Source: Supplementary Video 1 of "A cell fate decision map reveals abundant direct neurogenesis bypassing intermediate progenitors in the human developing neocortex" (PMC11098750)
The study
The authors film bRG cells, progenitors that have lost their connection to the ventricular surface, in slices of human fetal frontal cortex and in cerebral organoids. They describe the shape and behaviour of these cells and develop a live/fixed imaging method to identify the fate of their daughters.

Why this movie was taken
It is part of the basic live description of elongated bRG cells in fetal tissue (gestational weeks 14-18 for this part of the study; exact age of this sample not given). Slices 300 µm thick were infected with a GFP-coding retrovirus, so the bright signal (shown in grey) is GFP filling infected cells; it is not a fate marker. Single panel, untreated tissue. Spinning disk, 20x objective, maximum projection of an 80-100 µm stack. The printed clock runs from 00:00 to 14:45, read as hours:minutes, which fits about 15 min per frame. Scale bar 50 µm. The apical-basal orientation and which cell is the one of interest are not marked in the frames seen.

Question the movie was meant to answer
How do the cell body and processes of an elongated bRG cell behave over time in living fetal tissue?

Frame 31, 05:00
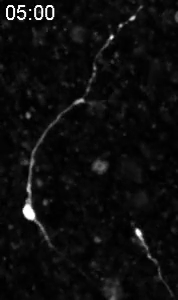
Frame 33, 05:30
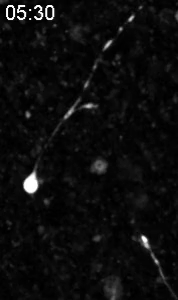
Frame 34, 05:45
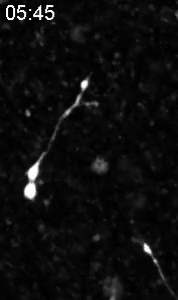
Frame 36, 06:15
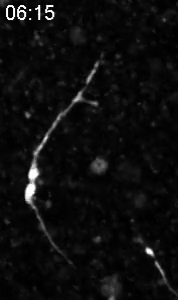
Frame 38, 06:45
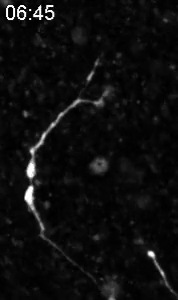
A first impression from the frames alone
The fork is pulled toward the soma during the jump and springs back at cytokinesis, while the side-branch tip hardly moves. Seen: between 05:15 and 05:30, as the soma jumps and the fibre straightens, the fork shifts roughly 15-20 µm somaward. By 05:45, when the soma is dividing, it is close to its old place again and it stays there at 06:15. The branch tip moves only a few micrometres during the pull, so the branch lengthens and then shortens. Nearby dim bodies stay put. Inference: the fibre carries a brief tension during mitotic somal translocation and then recoils, and the young side branch may act as a lateral anchor. The notes recorded the pull but not the recoil. The recoil could serve as a natural readout of force in intact tissue.

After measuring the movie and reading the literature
Fibre fork dips toward dividing cell, then returns
In one human brain stem cell, as it rounds up and jumps to divide, the fork in its long fibre is seen about 11 µm closer to the cell body for a single frame and is nearly back 15 minutes later; whether this is elastic recoil was not tested.

What could not be tested comes first. Tension, elastic recoil and anchoring need fast 3D imaging, cuts or inhibitors, and no other movie opened has a fork in the right place (0 of 5). The finding is one frame of one jump of one cell.

That frame is real. At 05:00-05:15 a side branch grows from a bend in the fibre. At 05:30 the soma is round and has jumped about 30 µm; at 05:45 it is dividing. The fork moves about 11 µm toward the soma (8-16 µm depending on where the merge point is drawn) and returns 9-10 µm by the next frame. A repeat with 18 tracing settings agrees. Landmarks and background move no more than about 2 px. The reader's 15-20 µm is high. The branch tip moves 3-6 µm; branch shortening is measurable, lengthening is not.

The shaft is straighter at the jump on a fixed span, 1.014 against 1.025-1.040, though a shorter span shows little contrast. It loses about 40% of its signal and then refills to several times that. Published work describes radial glial fibres thinning to a beaded thread in M phase and thickening later (PMC5290330).

Several results speak against a plain spring-back. The distal fibre is lost in the same interval as the return and stays lost through f41. The swelling below the fork does not go back with it. The bend recovers only by 06:45, an hour after the fork. Losing a distal anchor should also have let the fork move further toward the soma, so something else held it; the branch tip and the surroundings are candidates, neither tested.

Straightening at the jump can be seen by eye in Videos 2, 14 and 15, but measurement confirms none of them: Video 2 shows no effect on a fixed span, tracing fails in Video 15, and the shift in Video 14 is about 2 µm, within the wander of its neighbour. I therefore do not claim that fibres generally straighten or return.

My reading for this cell is that rounding and translocation draw a thinning fibre straight and carry the fork along, and that the fibre then refills and settles near its old track. Sliding of the branch point or a depth change could give part of the dip. The force-readout idea is not supported here.

The source paper prints these frames in Fig. 1i to show MST, without comment on the fork in anything I read. Extended Data Figs 1 and 6 and Fig. 5 do not address it. Five searches found no report of it.

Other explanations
1. Branch point sliding or zippering: in f33 branch and distal shaft merge smoothly, so the vertex may be a different material point. For: 6 px spread of the merge point; swelling not following it back. Against: distal beads also shift somaward (by eye). About 0.3 as the major part of the dip.
2. Release by loss of the distal fibre: coincides with the return, but losing a distal anchor under tension should let the fork move further somaward. About 0.1.
3. Depth/projection change: maximum projection of planes 4-5 µm apart, no z data. About 0.1.
4. Drift or registration: the authors applied StackReg, but measured background shift is 0-1 px. About 0.02.
5. Tip behaving independently of tension: it is a diffuse, changing structure in f31-f32 and f37-f38, so a few still frames are weak evidence of adhesion. About 0.5 for the branch part.

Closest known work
Nearest, PMC5290330 (opened by passages): human radial glia fibres thin in M phase, sometimes undetectable except for intermittent varicosities, and persist; in organoids the fibre thickens gradually after cytokinesis. Same: thinning, beads, refilling. What is left as new: only the one-frame displacement and return of a fork, n = 1.
PMC7467727 (opened by passages): oRG MST defined; depends on the basal process. No fibre mechanics in the passages read.
PMC11790904 (opened by passages): leading-process extension raises membrane tension and triggers somal translocation in neurons. Differs: neurons, not mitosis, no fork.
PMC7490296 and PMC7642122 (not opened, abstracts): forces and leading-process branching in neuronal migration.
Five searches gave no report of fork displacement during MST. Ostrem et al. 2014, cited in a check, did not come up and was not read.

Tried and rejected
Video 2 straightening: claimed in my first draft from unequal spans, withdrawn after the fixed-span test. Video 15 tracing: failed. Video 14 'return to the old bend': downgraded to by-eye, since the shift is about 2 µm, neighbour position wanders by several px and more, upper rows do not return, and f45-46 cannot be tracked. Drift and splicing: rejected for f29-f38. Tracings at f21 and f42-f45 are off the fibre and were not used. Fixed-height kymograph: of little use for the fork. Branch lengthening: within end-point error. A folder I did not open was not used.

